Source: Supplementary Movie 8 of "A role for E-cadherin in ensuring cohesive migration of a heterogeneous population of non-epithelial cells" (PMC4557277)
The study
The authors film the posterior midgut migrating in living Drosophila embryos. It contains epithelial cells (PMECs) and mesenchymal cells, including interstitial cell precursors (ICPs). They ask how these cell types move together and what E-cadherin and its trafficking do.

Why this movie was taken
It is one of the movies used to track nuclei. The embryo expresses ShiDN, a dominant-negative dynamin that interferes with endocytosis, in all midgut cells. StingerGFP (white, single channel) labels posterior midgut nuclei. In tracking, nuclei under 3.5 µm across were taken as PMECs and those over 5.5 µm as ICPs. Single panel, two-photon microscopy; projection of 2 z-slices of 1.5 µm. It begins at the start of germband retraction, one frame every 2 min. The file has 11 frames, so about 20 min if none were dropped; the methods mention 60 min recordings. No clock, scale bar or orientation label is visible in the frames seen.

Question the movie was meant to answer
How do the midgut nuclei move (speed, direction, coordination between neighbours) when dynamin function is disturbed?

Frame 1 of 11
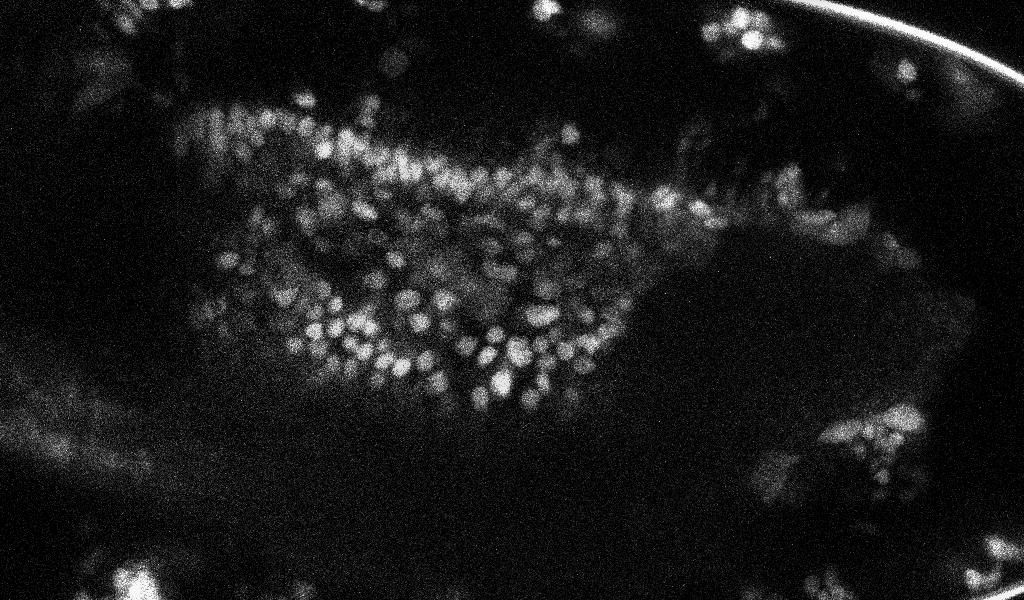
The posterior midgut is a mixed migrating tissue. PMECs have loosened their epithelial organisation, and ICPs travel with them as mesenchymal cells. In wild-type embryos, PMECs crawl along the visceral mesoderm, which serves as substrate and guide, and most ICPs are carried in the interior of the group. Keeping the two populations together requires adhesions that hold yet can be remodelled. Dynamin pinches off endocytic vesicles, so ShiDN should slow E-cadherin removal and recycling, along with uptake of other cargo such as receptors. The test is whether neighbouring cells still advance at matched speeds and directions.

At the start of germband retraction, the primordium is still one coherent mass. StingerGFP nuclei crowd along one flank, and a looser border on the opposite side curves around one end, enclosing a dimmer core of scattered nuclei. This fits PMECs outside and ICPs within, although some interior nuclei are probably dim because they lie partly out of the thin optical section. Small and conspicuously larger nuclei sit side by side in the looser border, so the two populations may not be cleanly layered there; without a scale bar I can't assign them. Any ShiDN effect has not visibly broken the tissue apart, but one frame cannot show whether its cells are moving.

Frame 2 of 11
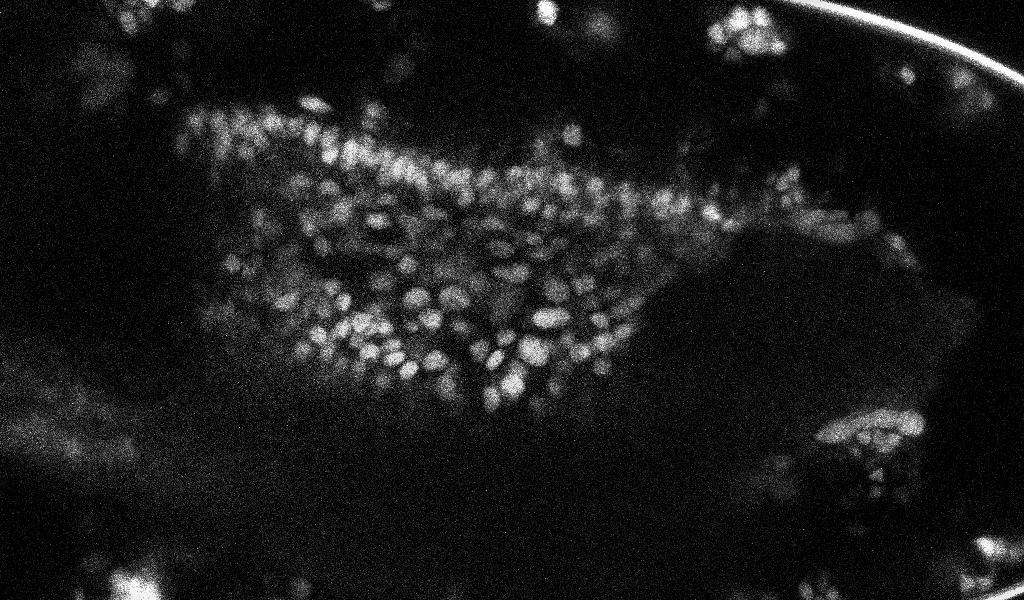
The midgut group is advancing as a cohort. Over one interval, nuclei in the core and looser border shift mainly toward the nearer rounded end of the egg, probably its posterior pole. The eggshell and a few isolated nuclei just outside the crowded flank barely move, so this is not whole-embryo drift. Active PMEC crawling could drive it, but early germband retraction could also carry the tissue the same way.

Neighbours largely keep their arrangement: the conspicuously large nuclei, possibly ICPs, travel with the smaller ones beside them, so adhesions evidently still transmit movement despite ShiDN. Speeds are less uniform than directions. Several large nuclei and parts of the core move farther than nuclei at the rear of the looser border and along the crowded flank, which would stretch or shear the group if it persists. One interval cannot attribute this to dynamin loss. Some nuclei look larger and brighter, probably because they have moved more fully into the thin section.

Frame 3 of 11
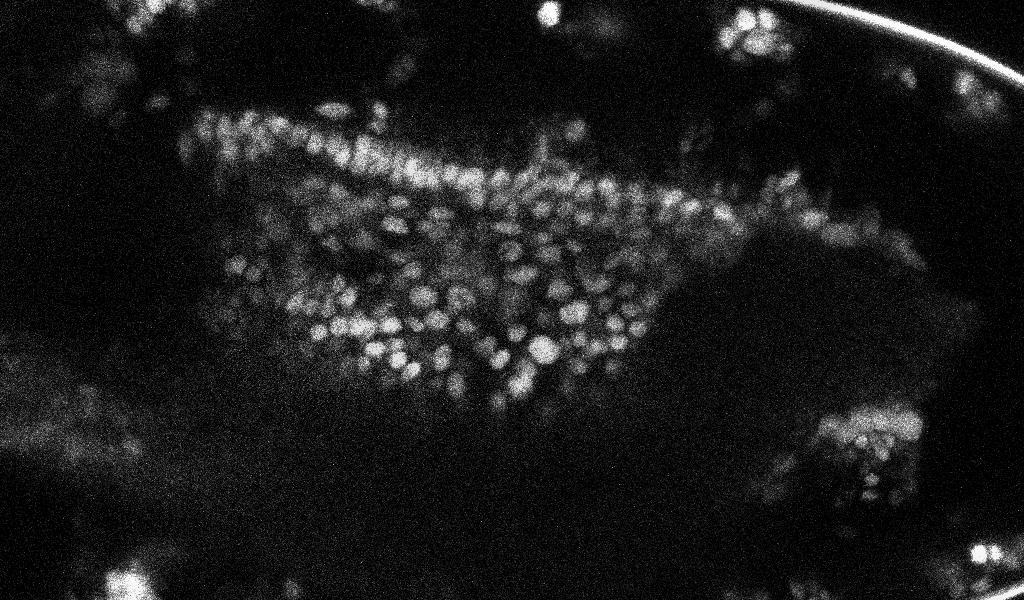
The midgut group keeps advancing toward the presumed posterior pole, but it is stretching along its path. The smaller nuclei at the front of the looser border and several core nuclei travel clearly farther than the rear of that border, where some barely move. A second interval with the same gradient makes uneven advance more likely than tracking noise. Rear neighbours still largely keep their order, while one large, probable ICP nucleus near the front outpaces the larger one beside it, so adhesion permits local slippage without the group breaking apart. Slowed E-cadherin turnover under ShiDN could make contacts exchange poorly and leave rear cells lagging, but front cells pulling harder would look similar without a control.

The crowded flank now also shifts forward, as does an elongated nucleus outside it, so the earlier view of the outside nuclei as near-stationary references needs softening. Germband retraction may therefore contribute, though uniform carriage alone would not explain the lag.

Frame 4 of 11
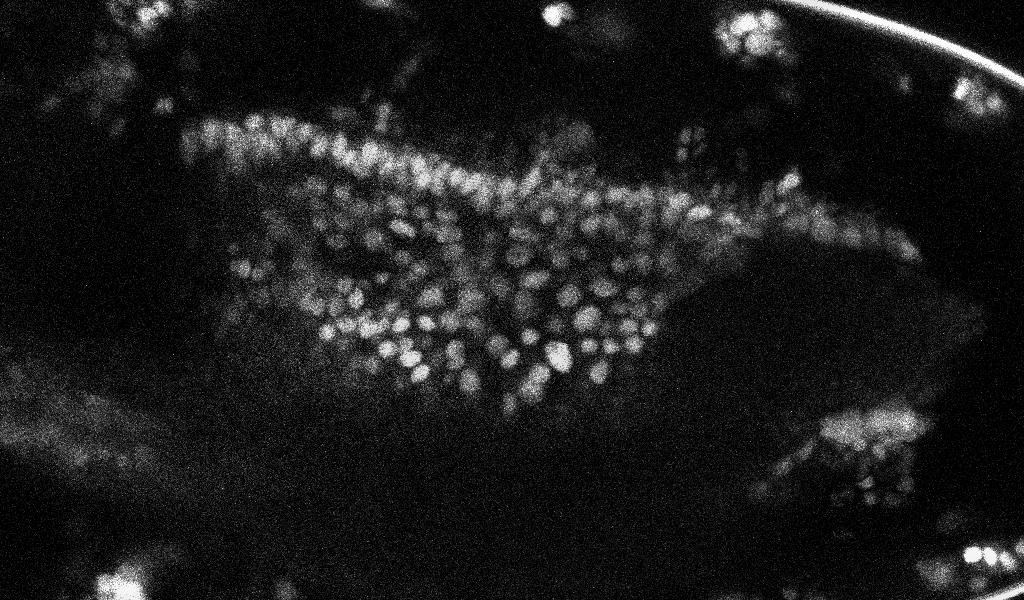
The midgut group keeps moving as a connected cohort toward the presumed posterior pole, and its rear now keeps up better. Rear nuclei of the looser border, some of which barely moved last interval, now advance about half to two-thirds as far as the fastest large nuclei nearer the front. The stretch gradient therefore persists but is shallower, which softens the idea of a fixed rear lag. Intermittent rear movement could reflect tension building until adhesions yield, perhaps more slowly under ShiDN, or simply uneven crawling.

Local order still holds in the rear row. The brightest large nucleus, a probable ICP, again gains slightly on its neighbours and changes from round to elongated; it may be squeezed between adherent cells, though a shift through the thin section could look similar. Front core nuclei also drift away from the crowded flank, whose adjoining part shifts the same way. That shared sideways component suggests tissue bending, possibly from germband retraction, added to migration.

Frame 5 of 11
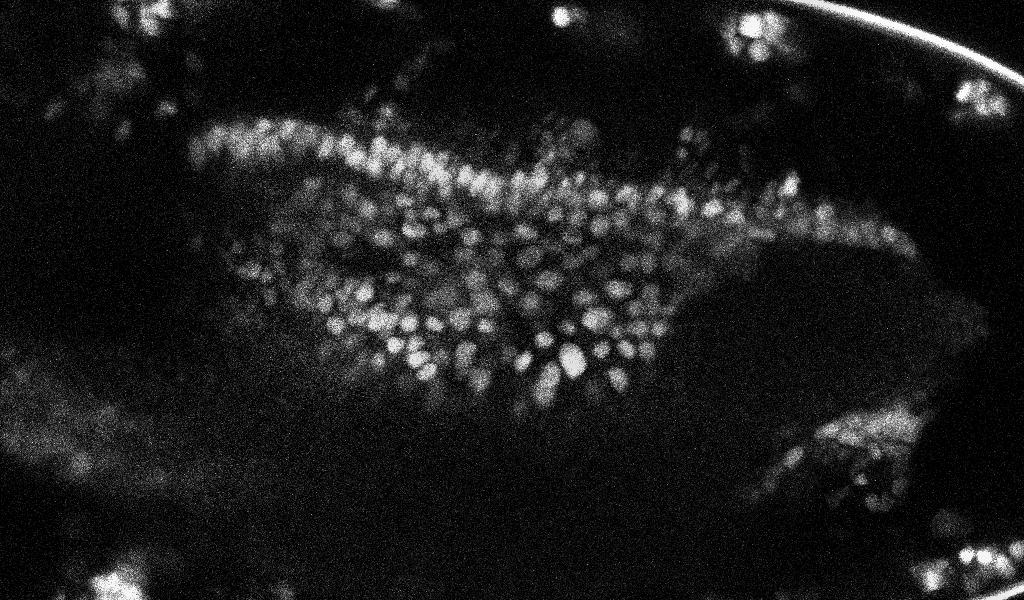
The midgut group keeps advancing as a connected cohort, and its speed is still graded from rear to front. Rear nuclei of the looser border and nearby core nuclei move roughly half to two-thirds as far as those nearer the front, so the shallower stretch of the last interval persists. Within the front cluster, the brightest large nucleus, a probable ICP, now moves in step with its smaller neighbours instead of gaining on them. Contacts there evidently still transmit motion under ShiDN, and its earlier slippage was not sustained. One neighbour at the outer edge does move farther and slightly outward.

The crowded flank behaves differently: its rear advances while its front end stays nearly in place, so it is probably shortening or curving as the interior slides past its front. Because isolated outside nuclei shift much less than the cohort, active migration probably adds to any germband carriage. The darker gap behind the front cluster comes mostly from an intervening nucleus dimming, probably as it leaves the section, and is not tissue tearing.

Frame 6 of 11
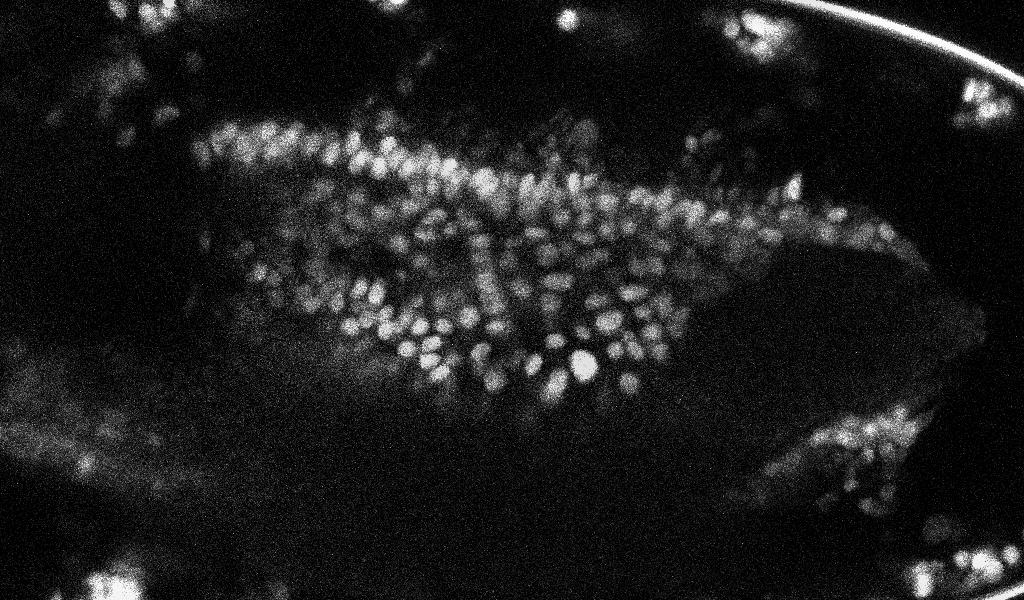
The midgut group now advances more evenly than before: nuclei at the rear of the looser border travel about as far as the front cluster, and slightly farther than the brightest large nucleus, a probable ICP. The lag seen over earlier intervals has largely gone here, so the stretch comes and goes and is not a fixed rear defect. Rear cells may be catching up as tension relaxes through their adhesions, or the tissue carrying them may have moved more uniformly.

Some slippage persists inside the core. A transverse file of nuclei advances less than several core nuclei just ahead of it, widening the gap between them. Most of the file was already present; it stands out more partly because its surroundings have dimmed. Poor contact exchange under ShiDN could favour such local shear, but so could different traction. Nuclei outside the group mostly move less, and the crowded flank's front end now appears to advance too, so germband carriage probably still contributes.

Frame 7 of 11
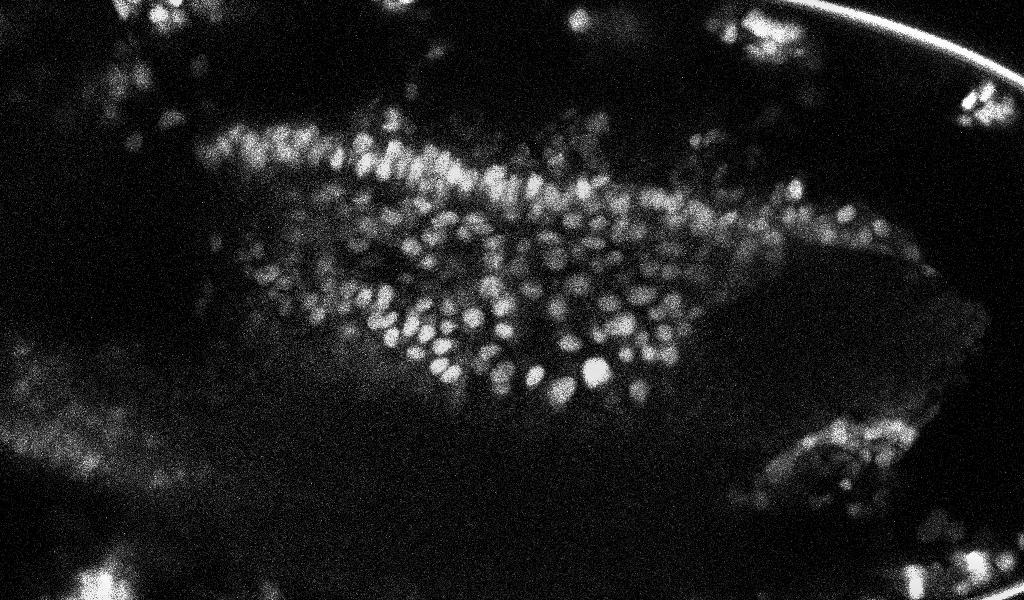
The midgut group advances again as a connected cohort, but its cells slide past one another at the front of the looser border. The brightest large nucleus, a probable ICP, moves almost twice as far forward as the elongated nucleus beside it, while the small nucleus behind shifts mainly outward and barely forward. Slippage has therefore resumed after pausing at frame 5, with local contacts yielding while the group holds. This nucleus is also rounder, consistent with less squeezing, though a depth shift could look the same.

The rear border advances only about 70% as far as the front, and its rearmost nuclei nearly stall, so the previous interval's even advance is not sustained. The inner part of the front cluster and the deep core ahead move as fast as the bright nucleus or faster. The transverse file becomes uneven as its middle lags its ends. The rear and middle of the crowded flank nearly match the border's pace, but its front part lags at about half of it, so the flank is shortening or bunching up toward the pole. Some isolated outside nuclei move comparably and others hardly at all, so carriage by surrounding tissue remains possible, and ShiDN's contribution cannot be separated without a control.

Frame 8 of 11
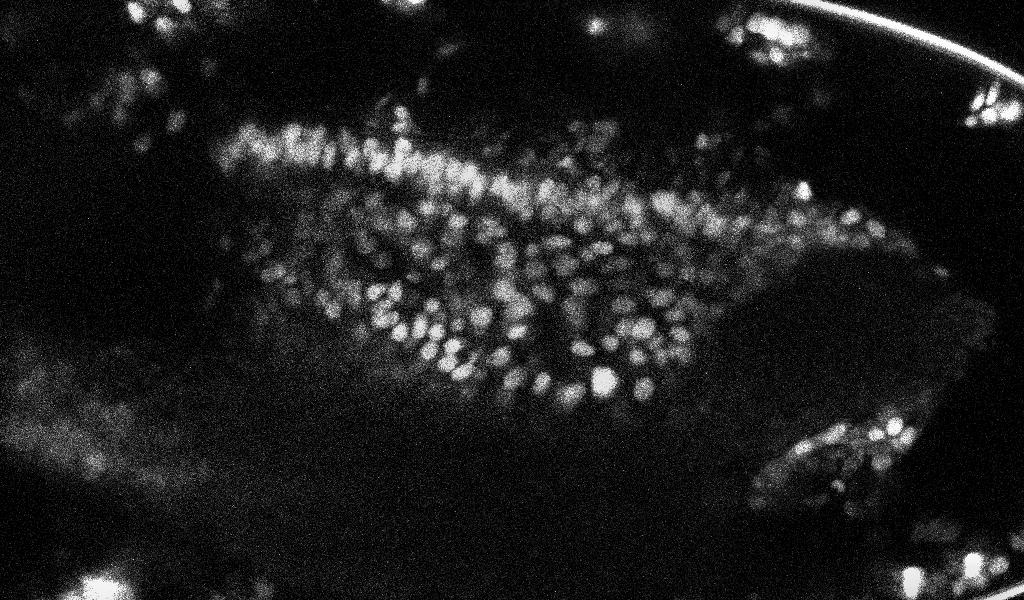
The midgut group keeps advancing as a connected cohort, and its interior now clearly outruns the outer edge of the front. The brightest large nucleus, a probable ICP, shifts as much outward as forward, the nucleus directly ahead advances still less, and nuclei deeper in the front cluster travel up to about twice as far forward. The bright nucleus's earlier lead over its outer neighbours was therefore temporary. It may be deflected around a slower neighbour or pushed sideways by cells arriving behind, with contacts still yielding locally under ShiDN.

The transverse file of core nuclei now moves at least as far as the rear border, which itself regains the pace of the front border, and its lagging middle catches up, so that shear also reverses. The rear of the crowded flank advances more than its front end, supporting renewed shortening or curving there. Several nuclei outside the group move about as far as much of the cohort, so surrounding tissue probably carries part of this advance.

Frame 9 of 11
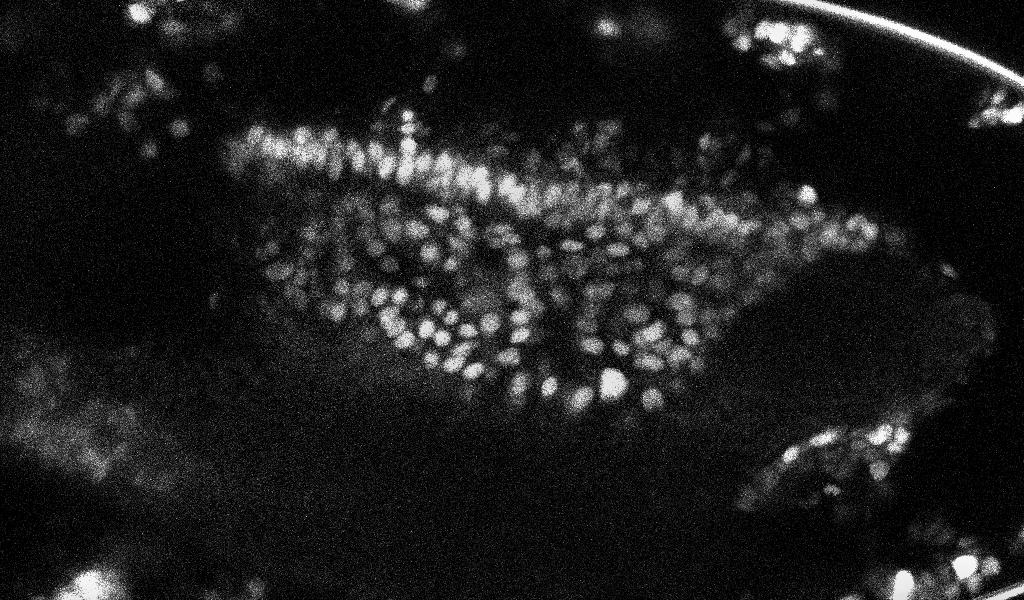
The midgut group keeps advancing as a connected cohort, and the deep core beneath the crowded flank remains its fastest part. Nuclei there travel roughly a third to a half farther than most of the border. The rear border lags the front border slightly, with individual rear nuclei varying widely. The brightest large nucleus, a probable ICP, moves mainly forward again, in step with its nearest followers. The nucleus directly ahead now yields outward as well as forward, so contacts transmit motion while still slipping under ShiDN. The transverse file bends as its middle advances and its outermost nucleus lags.

Beyond the midgut, some nuclei alongside the crowded flank move toward the presumed posterior pole, while several near the pole on the far side move away from it, as they have in earlier intervals but faster now. That opposed motion suggests tissue turning around the pole, as expected in germband retraction, and strengthens the case for carriage. The faster core probably reflects cell movement or tissue shear added to it.

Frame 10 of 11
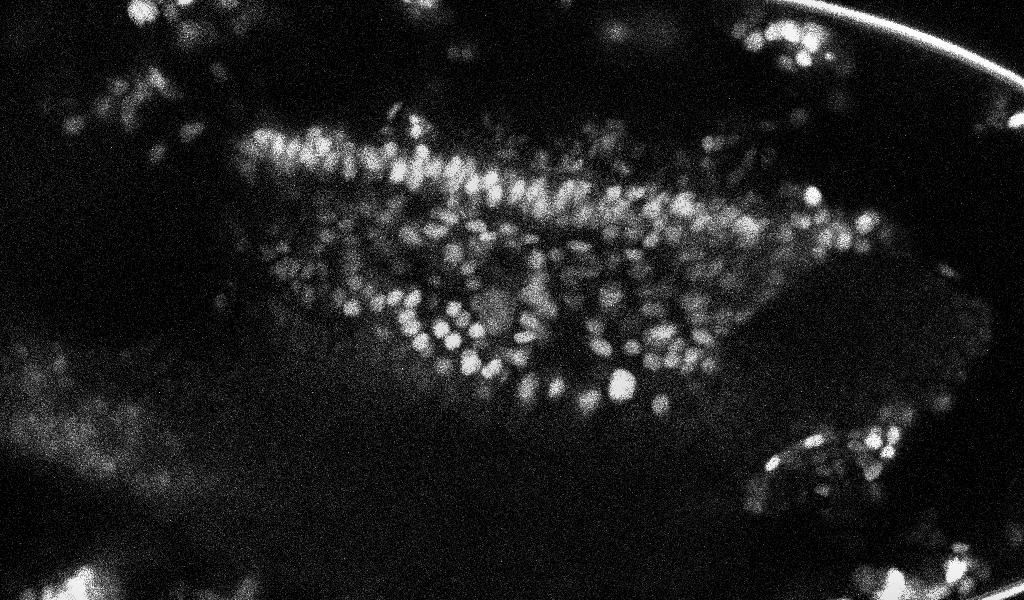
The midgut group keeps advancing as a connected cohort, but it now closes up along its path: much of the rear border moves somewhat farther than the outer front, opposite to the stretch seen early on. The deep core beneath the crowded flank remains fastest, at up to about twice the pace of the front edge, so last interval's shear persists and strengthens. The transverse file bends further as its inner end surges and its outer nuclei lag. The brightest large nucleus, a probable ICP, travels in step with its neighbours, so contacts there transmit motion under ShiDN.

The crowded flank's front part advances only about half as far as its rear, and nuclei near the pole on the far side again move away from it. Continued germband retraction probably turns and carries the tissue, with the core sliding within it.

A large, faint, diffuse body behind the file becomes clear, filling about the area of a whole cell and about twice the diameter of nearby nuclei. A compact nucleus that had travelled at its outer edge disappears in the same interval. This cell has probably entered mitosis, with StingerGFP spreading out as the nuclear envelope breaks down, though a nucleus leaving the thin section beside an out-of-focus cell could look similar.

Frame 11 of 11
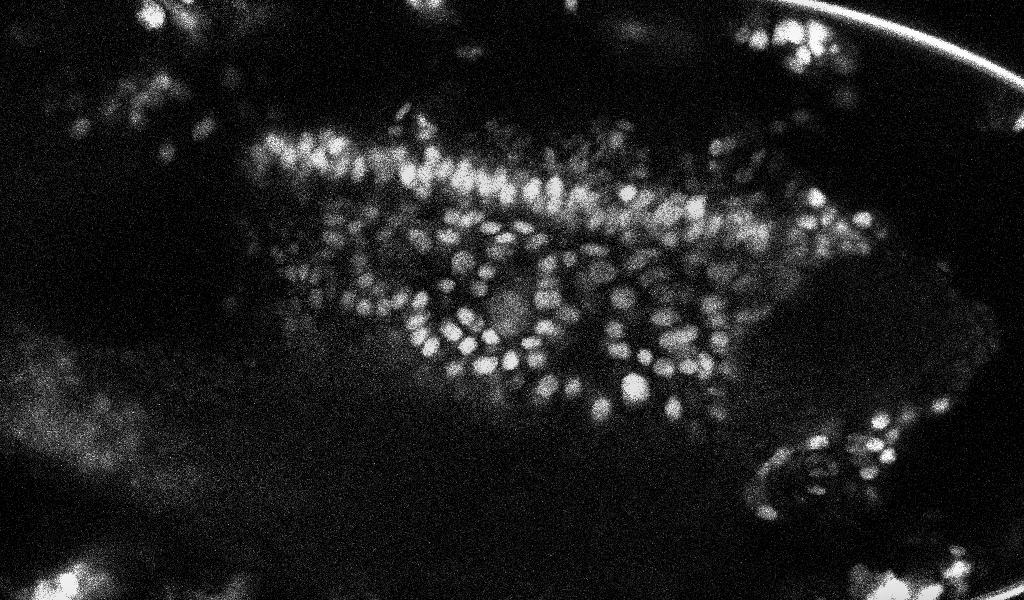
The midgut group keeps advancing as a connected cohort, and the deep core beneath the crowded flank has lost its lead: most core nuclei there now keep about the pace of the border, which has sped up. The inward shear has therefore relaxed in this interval. Sliding now shows within the front cluster, where several inner nuclei travel roughly a third farther than the brightest large nucleus, a probable ICP, and its outer neighbours. The rear border keeps pace, with contacts still yielding locally.

The crowded flank's body advances while its front end stays almost still, so it probably continues to shorten or curve under tissue carriage. The diffuse body persists and moves with its neighbours, so it belongs to the cohort; it has not separated into daughters, so mitosis remains probable and unproven.

Over these roughly 20 minutes, ShiDN does not abolish cohesion or shared direction, and the cohort's typical speed rises by about half. Local leads come and go, but the rear ends up having advanced less than the front, so the group has lengthened slightly. Attributing any of this to slowed E-cadherin turnover needs matched controls and subtraction of germband movement.

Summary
In wild-type embryos, PMECs crawl along visceral mesoderm and carry the mesenchymal cells, including ICPs, attached to their inner side (PMC9281564), through adhesions that must hold yet remodel. ShiDN should slow endocytosis, including E-cadherin removal and recycling. Here the midgut still moves as one cohort toward the presumed posterior pole throughout the 20 minutes, and its typical speed rises by about half. The brightest large nucleus, a probable ICP, travels about four of its own diameters. Rear border nuclei advance about 65–95% as far, and most of the inner front advances farther, so the group ends slightly longer than it began.

Local speeds fluctuate along the way. The group stretches early (0–4 min), the gradient eases by about 6 min, and the rear matches the front by about 10 min. Cells slip past one another at the front around 10–14 min. The deep core outpaces the border from about 10 min, most strongly at 16–18 min as the rear closes up, and loses that lead by 20 min. Meanwhile the crowded flank shortens or curves because its front part lags, and nuclei on the far side of the pole move away from it in nearly every interval. Germband retraction therefore probably carries part of the tissue.

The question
The movie answers this partly. Direction is shared in every interval, and neighbours largely keep their order, so ShiDN does not abolish cohesion or collective movement. Speed is less well matched: frames 2–5 show graded advance, frames 7–8 show slippage around the probable ICP, and frames 7–10 show a fast core. Most of these differences are brief, but the early stretch is not fully recovered.

The study's example wild-type movie also advances faster at its front than at its rear and stretches by a similar fraction (about 8% against 7% here), so stretching alone is not a sign of dynamin loss. Directions among neighbours are slightly less aligned here at first than in that example, and similar later. One embryo of each, at unknown relative scale and slightly different views, cannot settle whether dynamin loss slows cells or weakens coordination. There is no absolute scale or measure of endocytic block, and germband movement is not subtracted. Assigning nuclei to PMECs or ICPs remains provisional, especially in a thin optical section.

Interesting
A transverse file of core nuclei, clear by frame 6 and still recognisable at frame 11, bends as its parts take turns leading. It could be a strongly adherent row or an internal tissue boundary. I am moderately sure the file is real and unsure what it is. Membrane and E-cadherin imaging through full depth, with laser cuts across the file, would test this.

A large, diffuse, cell-sized body behind the file (frames 9–11) is probably a mitotic cell with StingerGFP dispersed after nuclear-envelope breakdown. A compact nucleus at its edge vanishes as it fills in, and in the study's Rab11DN movie a bright nucleus similarly becomes a large diffuse body, elongates and is followed by two smaller nuclei. Confidence is moderate, because no daughters appear before this movie ends and an out-of-focus cell could look similar. A histone marker with deeper stacks and longer recording would show chromosomes and daughters.

The group of nuclei on the far side of the pole changes from a compact mass with a faint arc beside it (frame 4) to a partly hollow, curved outline (frames 9–11). The tissue may be folding or opening a lumen as the germband turns, or the section may simply cut it at another level. Confidence is low to moderate. Volumetric imaging with hindgut and mesoderm markers would decide.

